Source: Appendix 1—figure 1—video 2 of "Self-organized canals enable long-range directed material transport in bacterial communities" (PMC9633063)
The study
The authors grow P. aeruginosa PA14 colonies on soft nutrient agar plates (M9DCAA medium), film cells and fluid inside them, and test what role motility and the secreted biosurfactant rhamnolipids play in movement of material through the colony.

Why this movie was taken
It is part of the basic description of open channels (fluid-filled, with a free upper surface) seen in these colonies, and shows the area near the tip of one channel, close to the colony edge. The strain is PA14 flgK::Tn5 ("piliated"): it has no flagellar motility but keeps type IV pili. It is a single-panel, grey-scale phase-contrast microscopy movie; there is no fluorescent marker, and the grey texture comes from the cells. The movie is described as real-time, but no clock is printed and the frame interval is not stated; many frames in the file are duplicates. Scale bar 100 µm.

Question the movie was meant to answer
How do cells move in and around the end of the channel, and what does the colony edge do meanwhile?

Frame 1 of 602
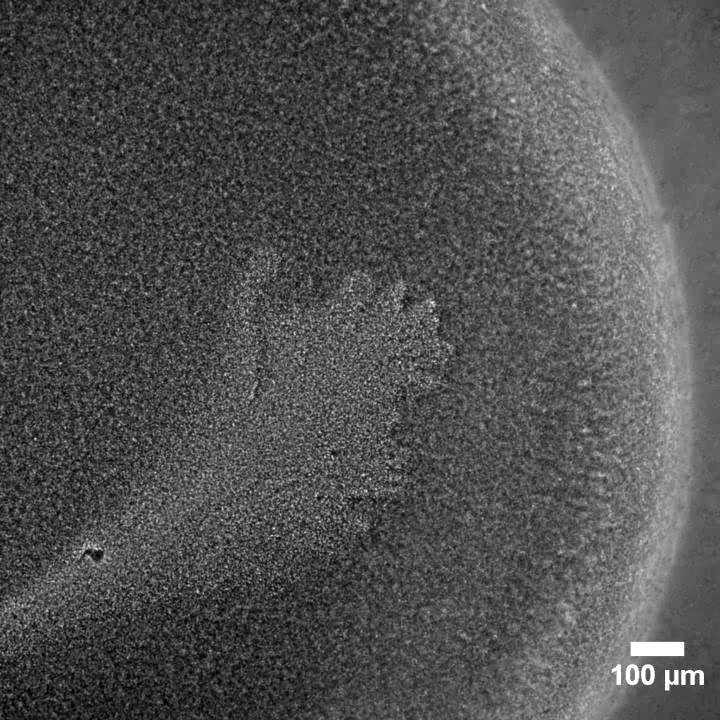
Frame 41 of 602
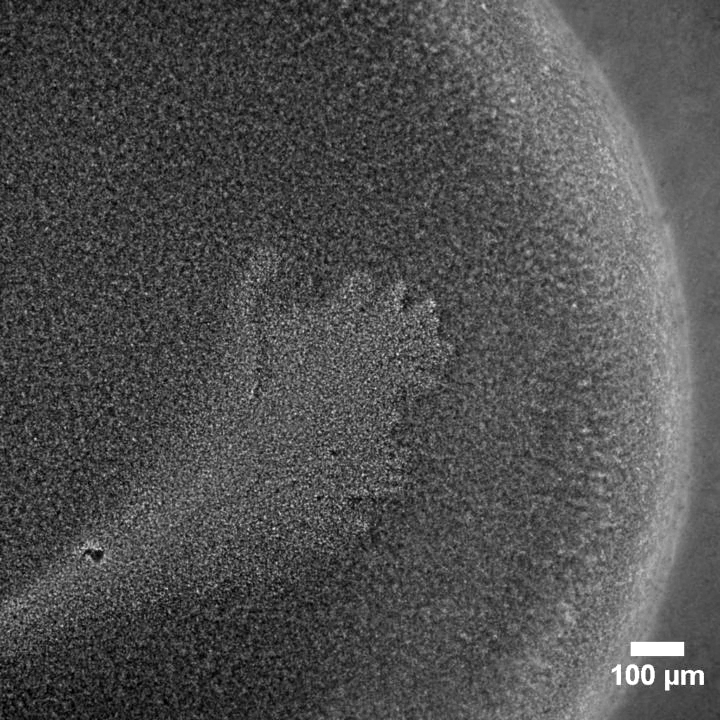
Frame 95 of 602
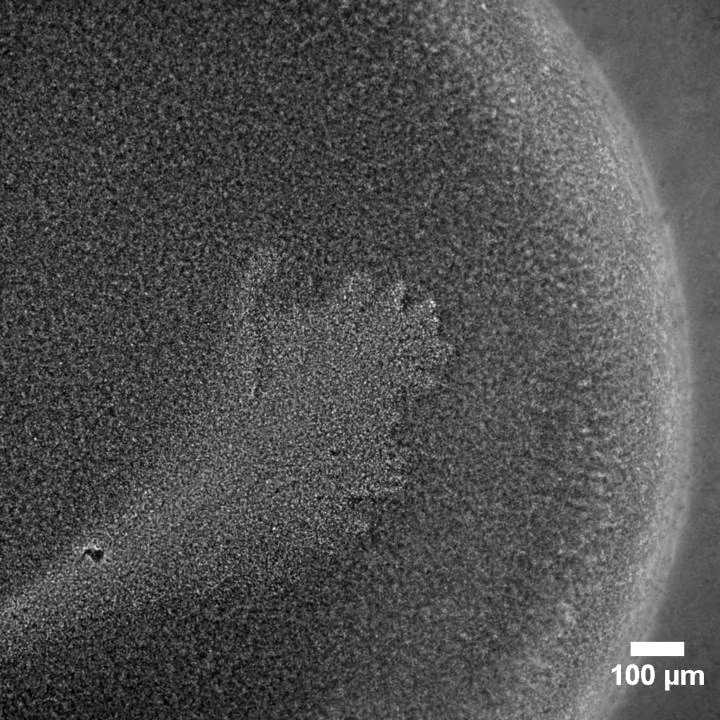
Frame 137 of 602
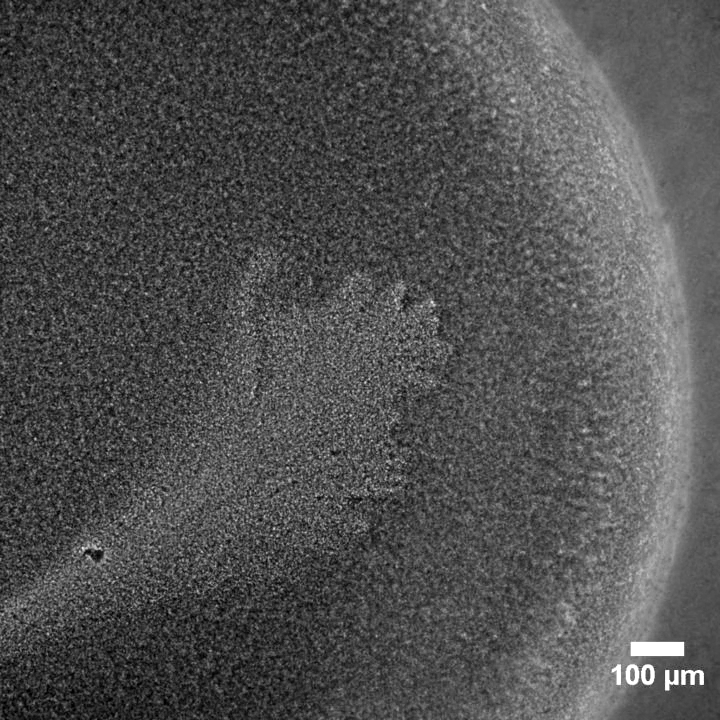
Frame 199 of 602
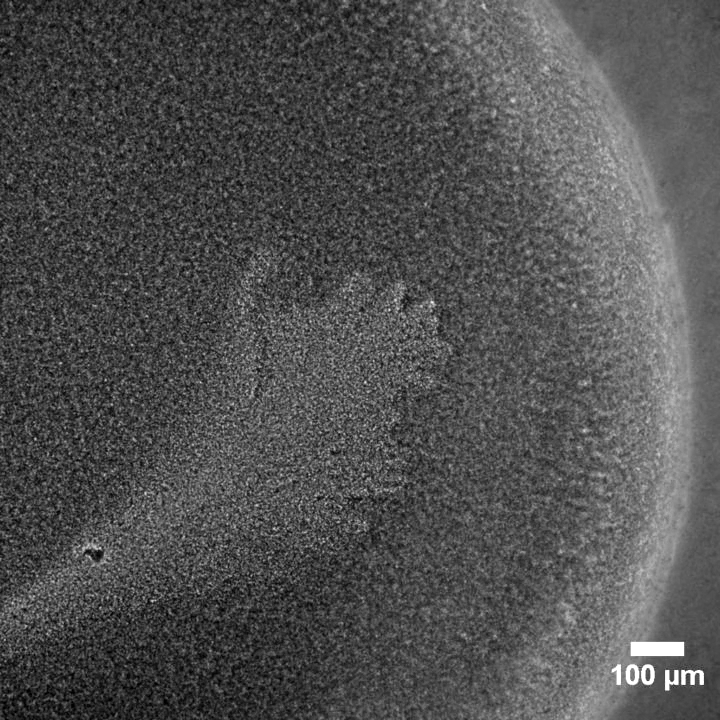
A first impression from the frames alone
Cells are delivered steadily to a closed end, yet there is no visible sink. Seen: grain streams outward from start to end with no inward return stream. The tip does not extend, the fan does not obviously crowd, the packed zone beyond shows no net drift and the margin stays still. Established: suspended volume must be conserved. Inference: fluid may leave as a thin film over the packed cells, soak into the agar, or return at a depth that gives little contrast, as in a surface-driven stream with counterflow below. Cells may deposit and thicken the rim. Each route would mean something different for what channels deliver.

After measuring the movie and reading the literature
Flow stops at canal tip; its rim darkens
In one movie, fluid carrying bacteria streams steadily into the blind end of a colony canal with no visible return stream while the rim of that end slowly darkens, but whether this is cells piling up or the canal shrinking, and where the water goes, cannot be told.

A canal in a colony of non-swimming Pseudomonas aeruginosa ends in a lobed fan before a still margin. The first reader asked where the delivered material goes. There is one such movie, so everything below is about one tip.

What could not be shown comes first. If arriving cells build up the wall, the wall should darken most where flow runs into it. Over 33 separate stretches of rim the trend has that direction but is not significant (p = 0.24; head-on walls against swept walls p = 0.22). No height, depth or tracer data exist to test the water route.

What is seen is firmer. With static texture removed, flow points outward and slows from neck to lobes, steadily through the clip. Summed across its width it stays nearly constant over seven arcs and vanishes where the lobes end, provided depth and visibility vary little. No inward stream is visible: backward-moving texture is 4-13% of forward energy in most of the canal and 22-24% in the slow southern fan; reversed copies at 20-40% amplitude would have been noticed in the neck, and at about 40% in the lobes. A deep, faint return is not excluded. The margin and packed cells moved by 0.04 px or less, with a working control.

One part of the claim fails. The end does change: the rim darkens in 29 of 33 stretches, more than the packed zone just outside in 29 of 33, while the fan interior is stable. Four stretches brighten slightly. Simple blur does not explain it. Cells collecting at the wall, the canal shrinking as it dries, and a phase-halo change all remain. Against collection, the neck and flanks darken too, and outside bands at two lobe regions brighten.

If all the incoming layer had stayed, the front should have advanced tens of micrometres; it did not. Water leaves unseen, returns unseen, or the moving layer is thinner than it looks: a strong static texture lies with the moving one.

The paper already states the core: flow stops abruptly at the tip, the edge had ceased expanding, and cells settle near the edge; vesicles accumulate near the tip. Its model has no tip water balance. Swarm theory includes water exchange with the substrate, for another flow.

Verdict: mostly described in the source. The rim darkening is a small unexplained lead from one movie.

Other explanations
1. The canal narrows or sinks by drying on the stage, about 35% as the cause of darkening. For: flow is humidity-sensitive; canals retract when flow is opposed; finger tip retreats; flanks and neck darken too; no significant tie to impinging flow. Against: flow activity does not fall.
2. Focus, tilt or phase-halo change, about 25%. For: packed contrast falls 1.7%; a broad band beyond the tip also darkens about 1%; the right and lower-right outside bands brighten (+0.4 to +1.3) while the rim darkens, as an edge or halo change could do. Against: simple blur predicts almost nothing; fan interior and open agar are stable.
3. Surface-driven flow with deep counterflow, about 15% as an important water route (separate from the shares above). For: established fluid mechanics of closed ends. Against: no backward texture within the limits of; the paper's simulation is forward-only. Low-contrast depth stays open.
4. Only a thin skin moves, about 20% as a full answer to the volume question. For: static texture persists under the moving one (correlation 0.71 at lag 40). Against: paper gives channels 5-10 µm deep. Cannot be tested here.

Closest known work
PMC9633063 (source; opened in passages): nearest. Same movie, same abrupt stop, still edge, settling cells, vesicle accumulation. Left as new: only the measured rim darkening (29 of 33 blocks), the constant width-integrated flow up to the lobes, and the limit on visible return flow.
PMC9629828 (Insight, opened): repeats that cells settle at the edge; nothing on water exit.
PMC6491038 (swarm theory, opened in passages): water exchanged with the substrate closes the budget, but an osmotic inward flow with no canal.
PMC4613199 (B. subtilis bead flow maps, opened in passages): swarm flow near an edge, not a channel end.
PMC12632270 (swashing): search hit only, not opened.

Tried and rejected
- Cross-correlation: locked at zero shift by static texture.
- Changes of fan area and lobe edge within segments: saw-tooth locked to codec resets.
- Broad 1% darkening between lobes and margin: not separable from focus or tilt.
- Darkening against normal flow with overlapping samples, p = 0.04: not significant with 33 separate blocks.
- Simple blur as the cause of the rim change: predicted change below 0.01 grey level.
- Upstream movie as a return-flow control: frames repeated three times and back/forward 0.23-0.50, probably aliased.
- Vesicle movie and Figure 3 video 1: opened, not analysed.

